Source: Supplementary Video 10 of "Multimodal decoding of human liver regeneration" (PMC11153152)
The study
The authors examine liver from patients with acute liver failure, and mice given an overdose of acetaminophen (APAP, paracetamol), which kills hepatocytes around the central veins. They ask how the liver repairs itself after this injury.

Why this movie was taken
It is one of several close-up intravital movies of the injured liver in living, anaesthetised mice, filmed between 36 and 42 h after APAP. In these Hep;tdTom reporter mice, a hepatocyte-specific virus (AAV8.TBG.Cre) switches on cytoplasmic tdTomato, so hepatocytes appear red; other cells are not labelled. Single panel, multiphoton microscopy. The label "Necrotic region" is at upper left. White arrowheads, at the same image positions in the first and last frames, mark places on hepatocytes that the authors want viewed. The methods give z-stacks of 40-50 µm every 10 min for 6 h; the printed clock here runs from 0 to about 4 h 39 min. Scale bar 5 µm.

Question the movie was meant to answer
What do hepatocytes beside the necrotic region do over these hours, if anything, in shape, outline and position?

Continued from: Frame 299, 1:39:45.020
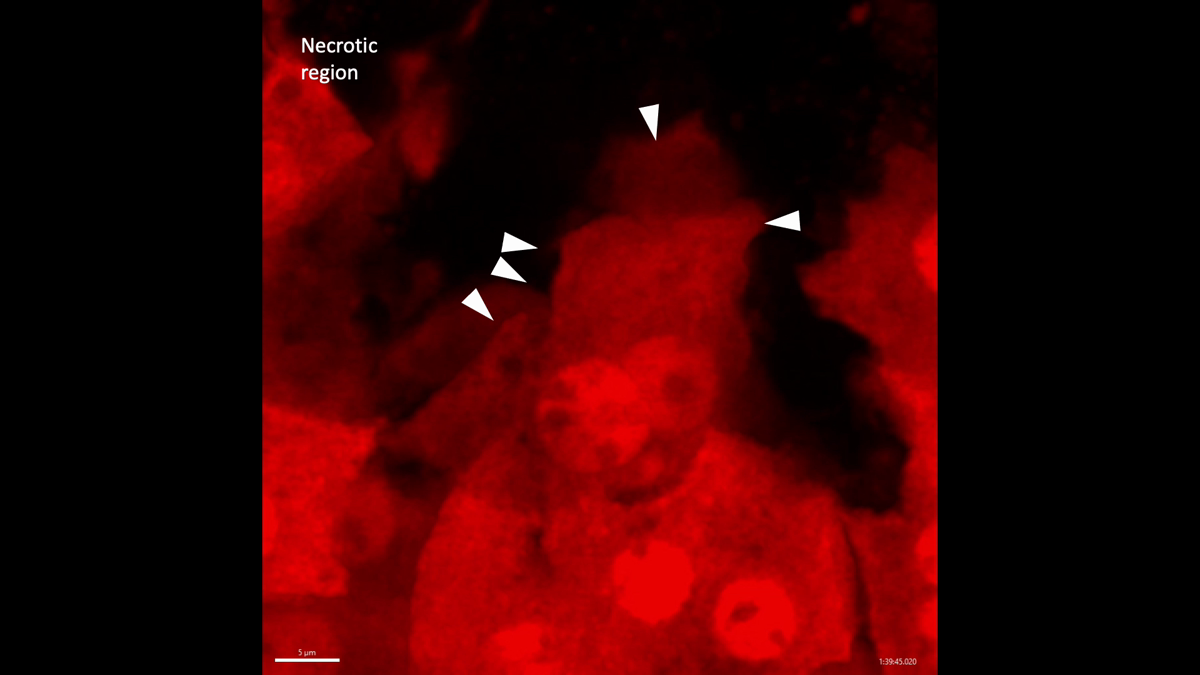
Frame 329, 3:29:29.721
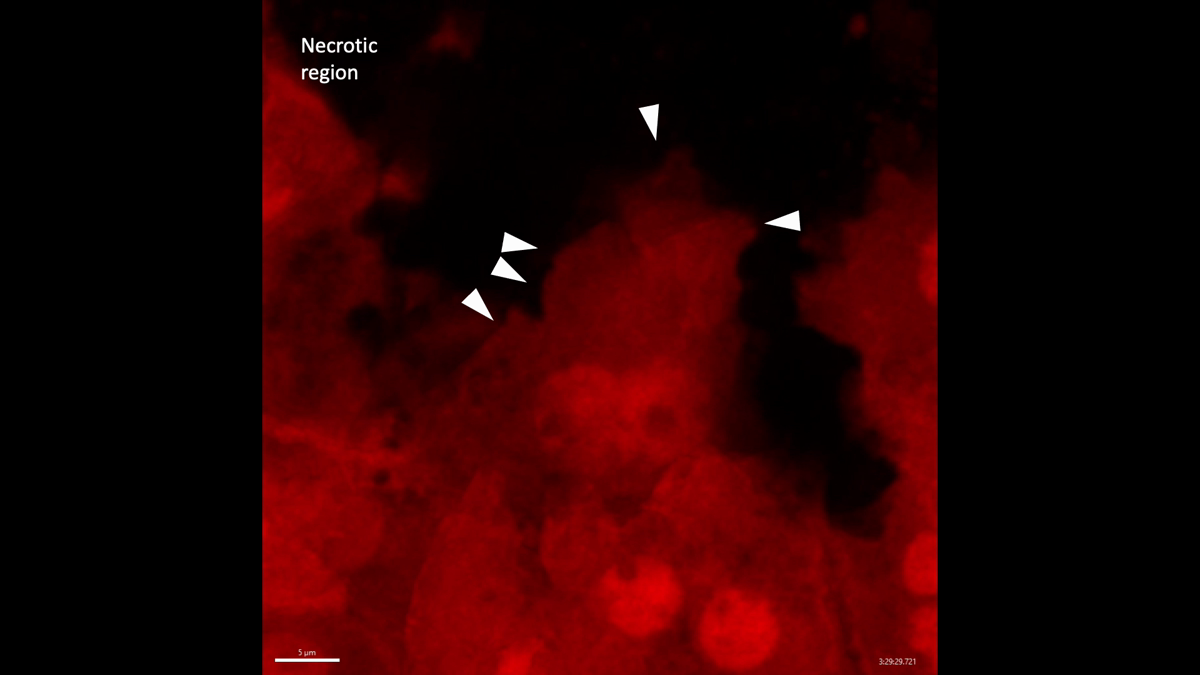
The clock has restarted and runs again from 1:40 to 3:30, so the hepatocytes gain no new time. The gap beside the central cell stays open. Its closed end retreats from the necrotic region by about 2 µm while the large cell's nuclei drift roughly 1 µm the same way, an excess too small to call widening. The tip of the hepatocyte across the gap also shifts about as far as the nuclei, so that cell makes no clear advance.

The central cell's side facing the gap fades gradually, whereas the opposite wall is sharper. That flank probably slopes through the optical section, so a small depth change could move its outline without any cell movement. The narrow cleft along the large cell's flank becomes faint after 2:10; its neighbours may be pressing together, but refocusing is as likely. Haze at the gap's closed end is present by 2:20, another sign that the imaged level varies.

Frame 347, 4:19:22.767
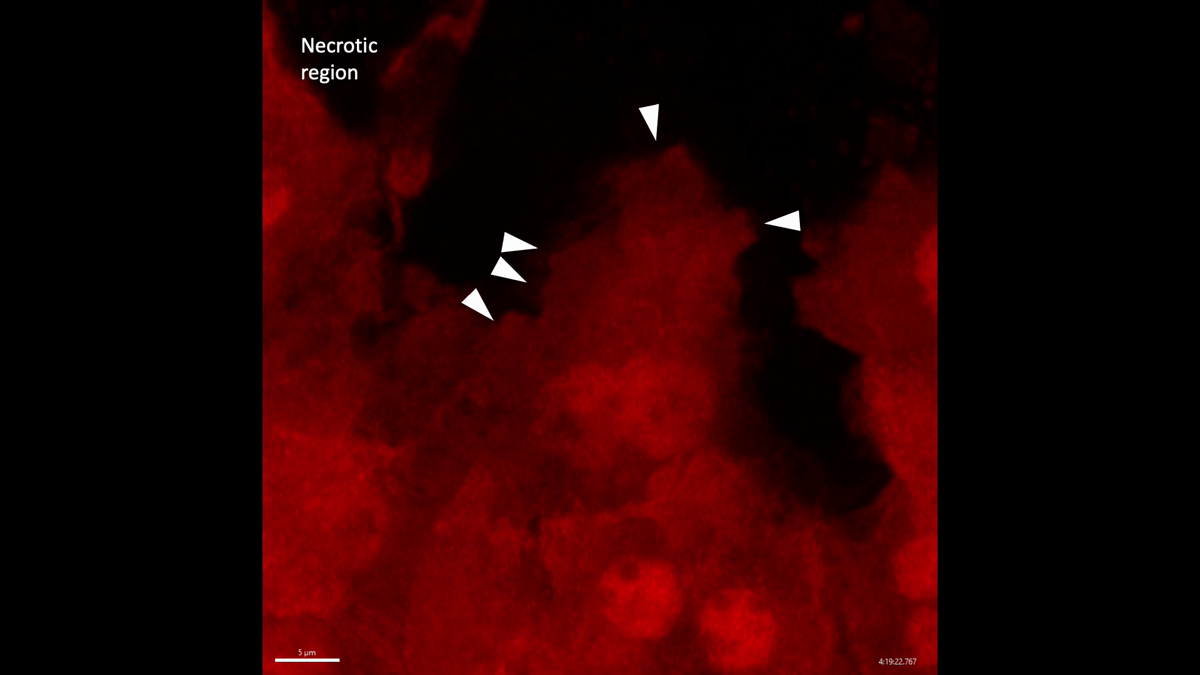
The border hepatocytes still keep their place. This repeats 3:30 to 4:20, so it adds no new time, but the side beside the separate process deserves another look. There, the dim tissue next to the tapered hepatocyte gains a clearer edge: a faint lobe about 3 µm wide at the bay's margin sharpens from 3:40 and is distinct by 4:00. Over the same period, dim cytoplasm partly fills a recess along the neighbouring hepatocyte. Both could be small, actin-driven extensions, but the recess starts to fill just as the separate process reappears, so cytoplasm from another depth is at least as likely. A dark pocket between these hepatocytes persists, so they have not sealed together throughout.

The process's tail is faintly present at 3:40 and its reach barely changes from 4:00 to 4:20, so it probably came into view rather than growing. A hepatocyte extension remains my preferred reading, although a detached hepatocyte fragment is possible.

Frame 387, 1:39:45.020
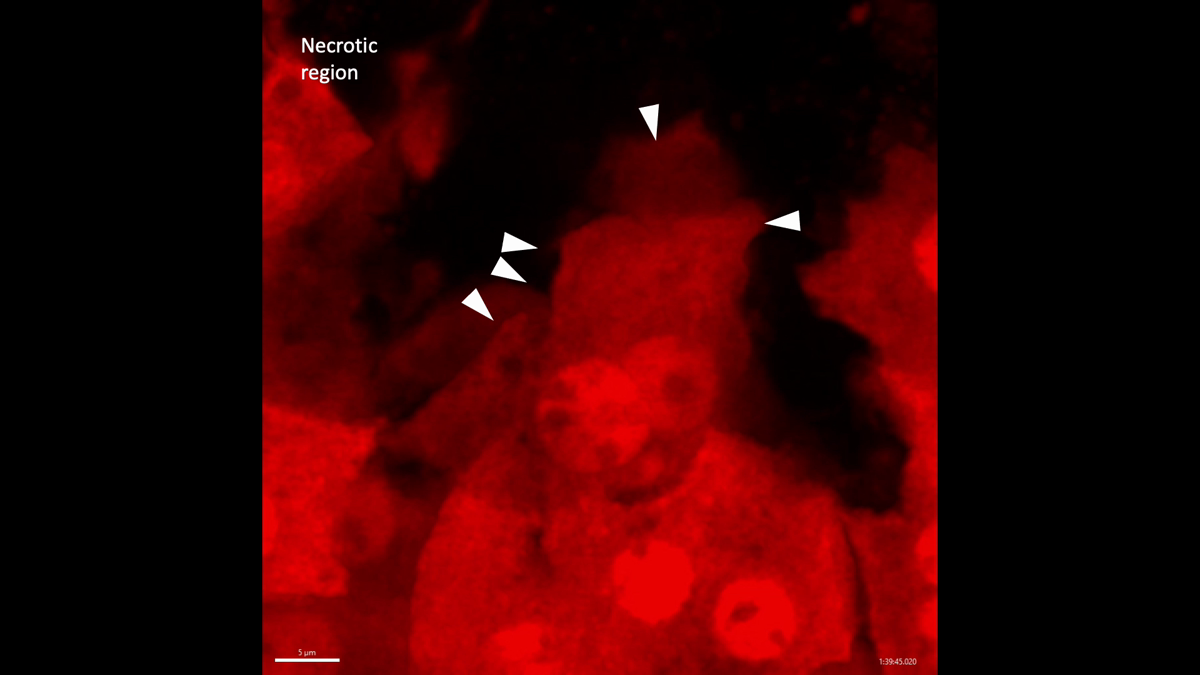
The border hepatocytes repeat their first 1:40, so nothing new happens in the tissue, but the gap's mouth shows how edges can approach each other while cell bodies do not. The mouth narrows from about 8 µm to roughly 4-5 µm, mostly after 1:00. Until 1:00 the central nucleus and the nearest nucleus across the gap keep nearly the same spacing as they drift together, so these hepatocytes are not crawling toward one another. Local edge spreading, probably actin-driven, could narrow the mouth, but well over half of the narrowing comes after 1:00, most of it by 1:30, as depth clearly changes.

The large hepatocyte supports that depth reading. At 0:50-1:00 two bright cytoplasmic profiles flank dimmer material, and by 1:30 one continuous cell lies there, as if the section had cut first through its uneven upper surface. Either nucleus of the central pair seen after this step could be the original one, so distances to it cannot be followed across the change.

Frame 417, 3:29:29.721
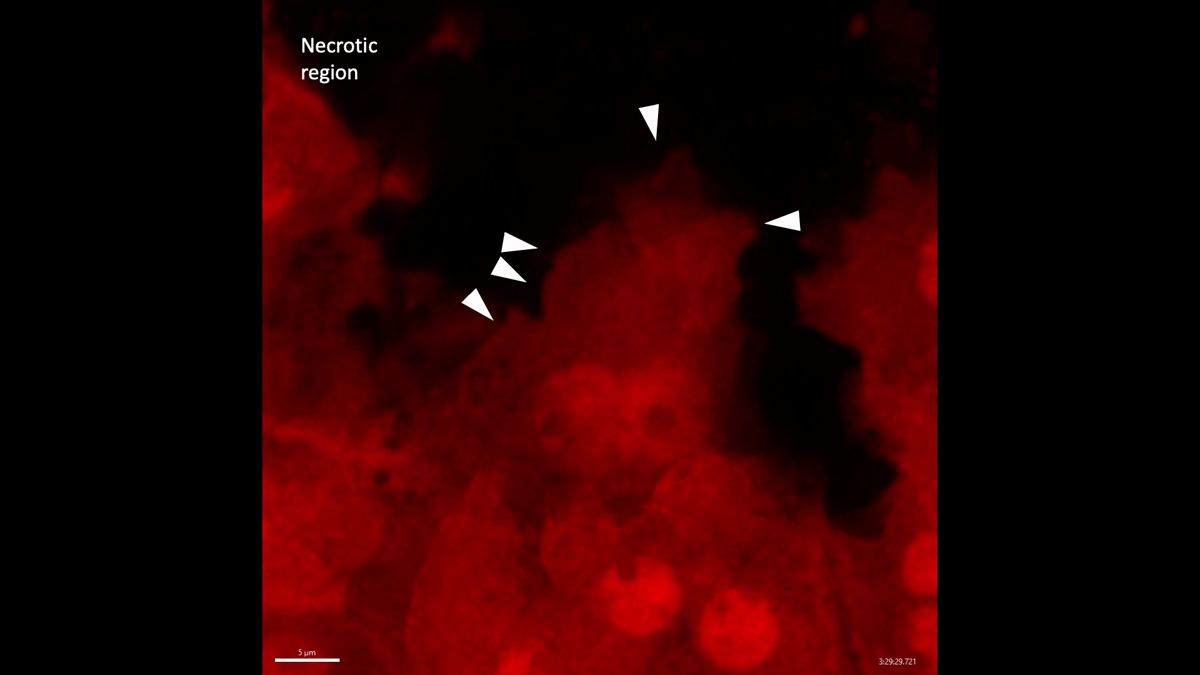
The border hepatocytes still hold their ground. This is 1:40 to 3:30 again, so it adds no new time, but changes inside the cells help separate focus from reshaping. The cleft along the large hepatocyte's flank loses much of its contrast by 2:20, then stays visible but faint to 3:30, so these neighbours have not sealed together. The gap's closed end is hazy around 2:20 and darker again by 3:30, though overall dimming contributes. A nucleolar shadow in the paired central nuclei is lost at 2:40, visible again by 2:50 and clear at 3:30. A nucleolus would hardly dissolve and re-form in step with such edges within minutes, so the optical section probably wandered.

By 3:30 a dim, round profile about 6 µm wide is distinct beside the large cell's two nuclei. It is far dimmer than they are, so it is more likely a lobe of cytoplasm than another nucleus; both original nuclei persist, so division is not shown. The gap's mouth stays about 4 µm wide.

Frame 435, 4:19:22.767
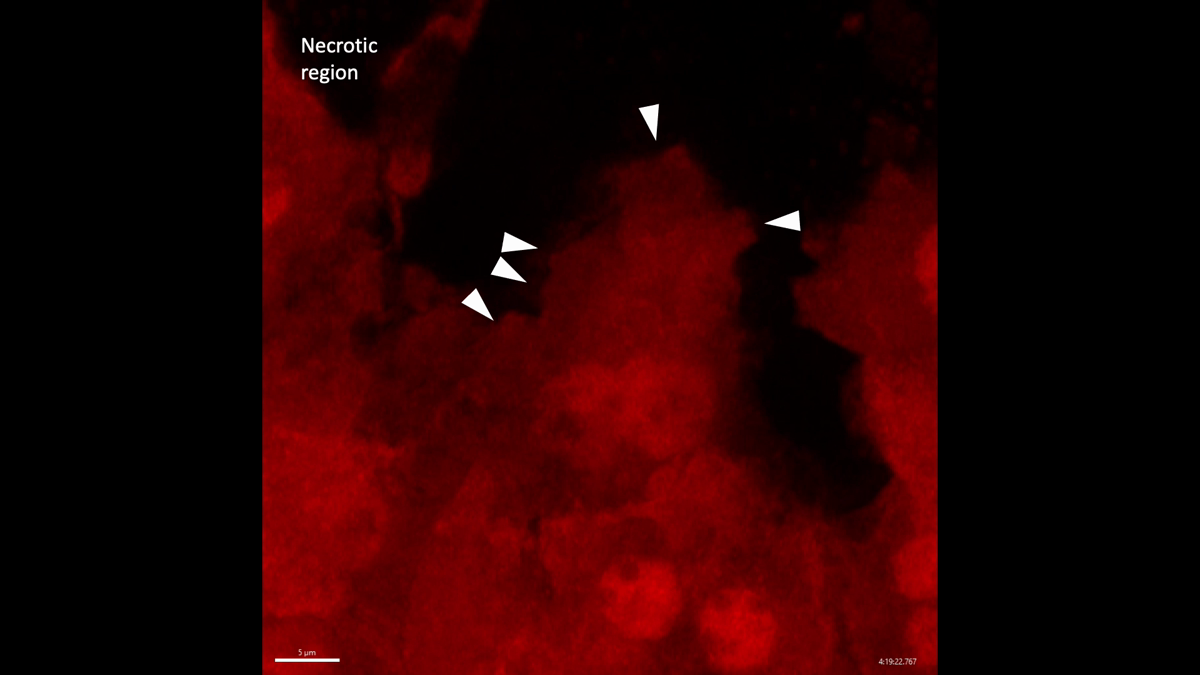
The border hepatocytes again show one edge filling out while their bodies stay put; this repeats 3:30 to 4:20, so it adds no new biological time. The hepatocyte across the gap is a useful control, because its angular ledge and small notch near the mouth persist and the mouth stays roughly 3-4 µm wide. The central cell's shoulder blends into its protrusion over the same period, so shared drift does not explain that change. Cytoplasm may be thickening the protrusion. However, the bright cell body fades while dim border tissue holds its signal, and a tilted optical section could affect one cell more than its neighbour, so the blending is not proof of inflow.

The large hepatocyte keeps both nuclei, but nucleolar shadows in one fade, then return in different places. The optical section probably moved through that nucleus, though the nucleus could also have rotated. The dim round profile beside these nuclei loses its outline by 4:20 without becoming nuclear-bright, as a lobe of cytoplasm would.

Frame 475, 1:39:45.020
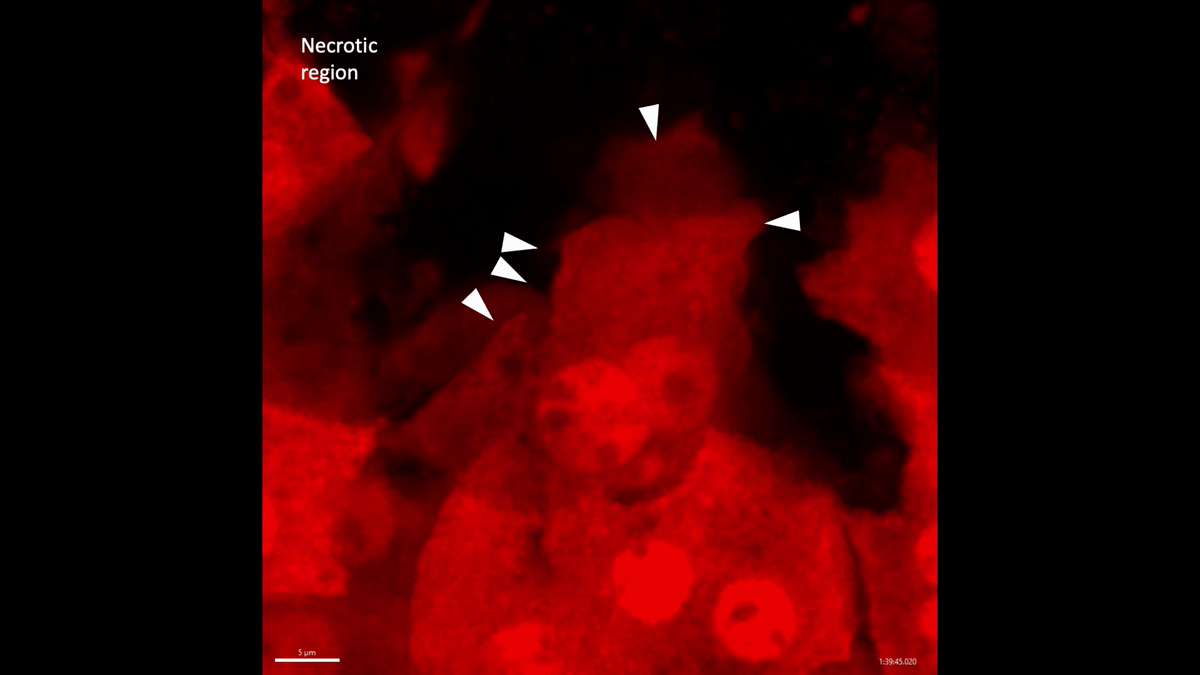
The border hepatocytes repeat their first 1:40, with no new biological time, but the author-marked sites matter here. The arrowheads are fixed in the image while the tissue drifts beneath them. At 0:00 the one at the gap's mouth touches the hepatocyte across the gap; by 0:50 it points close to the central cell's shoulder. The marked site therefore gives no simple before-and-after comparison of one cell edge.

Between 0:00 and 1:00 that shoulder and the central nucleus both shift about 6 µm the same way, most of it in the first 20 minutes, so the shoulder gains almost nothing on the nucleus. Its position at the arrowhead mainly reflects the cell being carried, not crawling into the gap.

The front's larger net gain over that hour, roughly 2 µm, lies on the opposite flank. Local spreading there remains possible, but depth changes could also expose a broader part of the cell.

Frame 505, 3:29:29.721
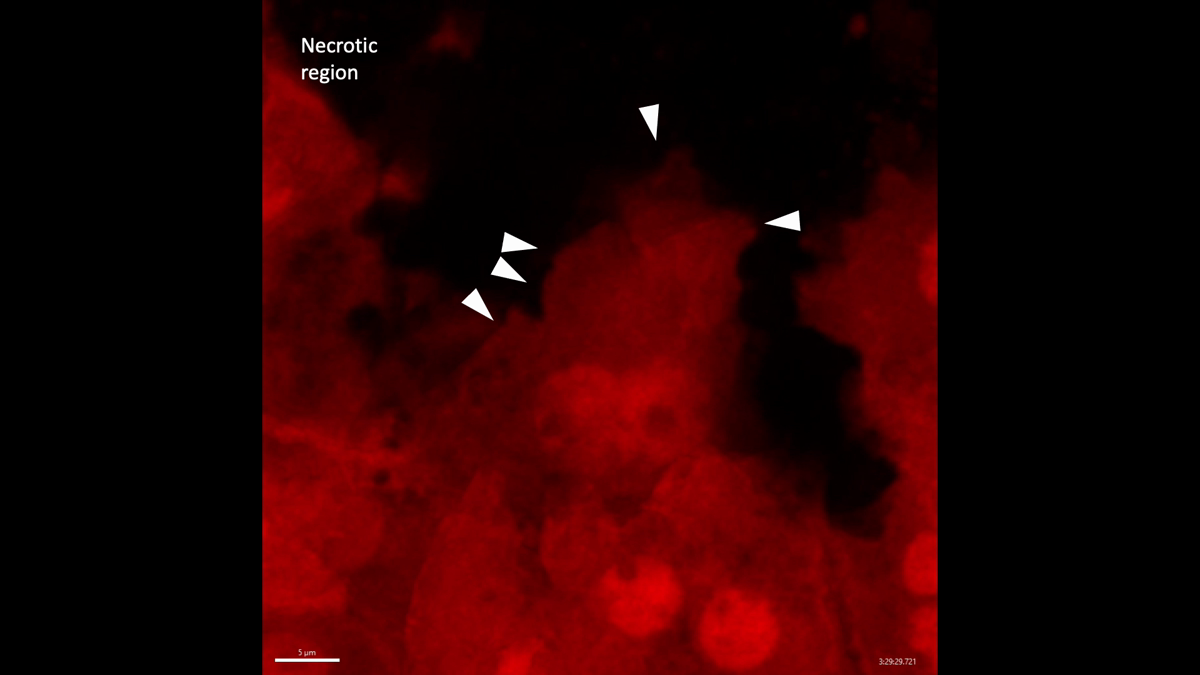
The border hepatocytes still make no clear advance; this repeats 1:40 to 3:30, so it adds no new biological time. The author-marked shoulder of the central cell, at the gap's mouth, stays almost under its arrowhead while the large hepatocyte's nuclei drift about 1 µm away from the necrotic region, mostly by 2:10. Relative to that tissue the shoulder gains roughly 1 µm. A small, probably actin-driven push could do this, but so could a section through a sloping edge, especially as the shoulder blurs.

The paired central nuclei do not settle it. By 3:30 the profile nearer the gap lies about 2 µm farther back, while its partner's has hardly shifted. Their overlap has probably been cut at another level, or the nuclei have turned slightly inside the cell. The protrusion's tip keeps pace with the tissue's drift until 3:20 and loses ground only at 3:30, so a steady retraction is not shown.

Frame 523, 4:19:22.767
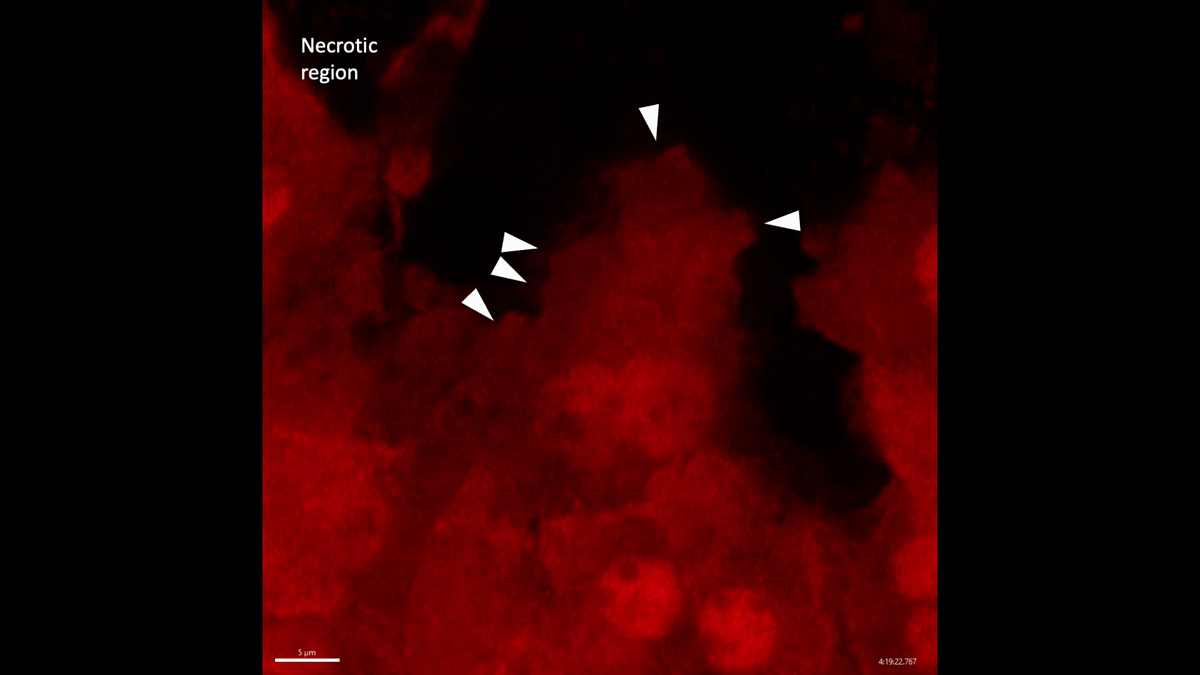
The border hepatocytes still hold position; this repeats 3:30 to 4:20, so it adds no new biological time. The large cell's two nuclei end within a fraction of a micrometre of where they began, so over this stretch the authors' fixed arrowheads do mark the same places on the cells. At those marks, the protrusion's tip, the shoulder at the gap's mouth and the tapered hepatocyte's tip each shift by under about 1 µm.

The central cell's clearest change is sideways. Just behind its tip, the visible protrusion widens by about 2-3 µm, most of it by 3:40, and dim cytoplasm later softens the corner beside the shoulder. At 3:30 itself the protrusion and the separate process are both unusually faint, and both come back together. The widening is therefore better read as a thin sheet returning to the optical section than as new actin-driven spreading, which would not need the detached process to return in the same step.

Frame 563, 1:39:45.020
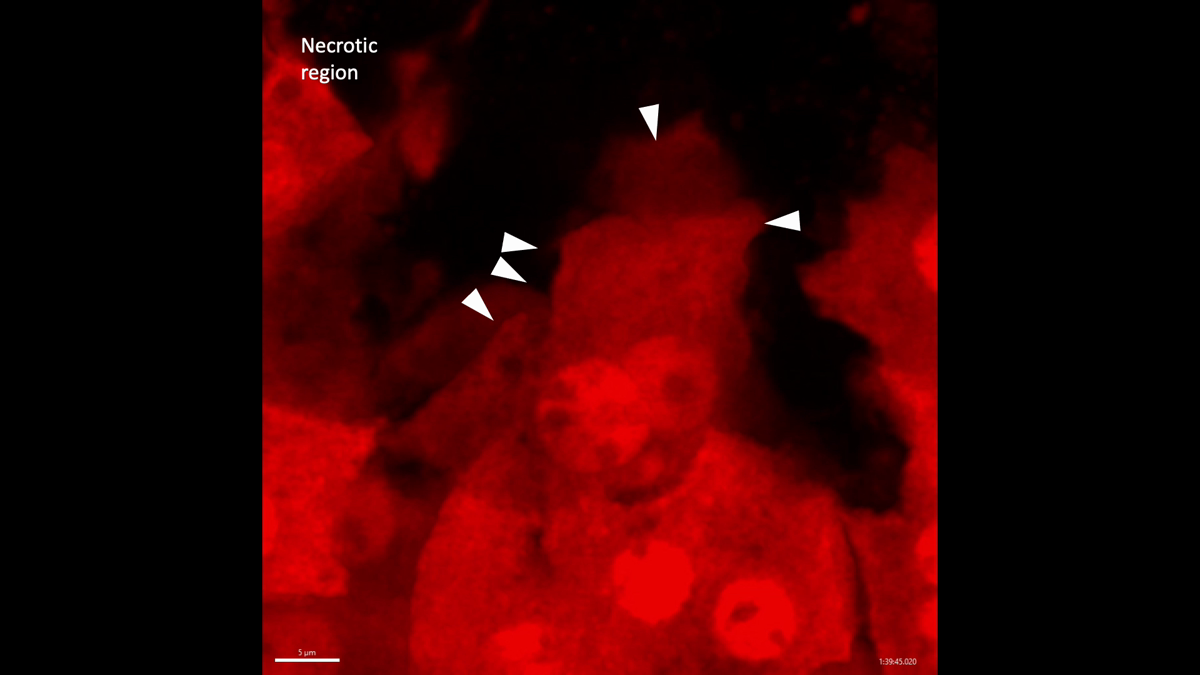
The border hepatocytes replay their first 1:40, so the tissue gains no new time. The flank facing the necrotic region, where three of the authors' arrowheads sit, shows that this comparison does not follow one cell edge either. For the first hour, a dim, dome-shaped hepatocyte profile lies beside the central cell, carried along as the tissue drifts. Between 1:00 and 1:30 a dim oblique band and, behind it, the brighter tapered hepatocyte take its place, just as the large two-nucleus cell appears. A dome could not plausibly become two sharply bounded profiles by ordinary spreading this quickly, so the optical section probably passed through overlapping hepatocytes.

The tapered tip therefore need not have grown toward the necrotic region, and its shape is best judged only from 1:30 onward. The last step, 1:30 to 1:40, leaves the outlines nearly unchanged, showing no fast crawling. Slow, actin-driven reshaping remains possible, but migration is still unshown.

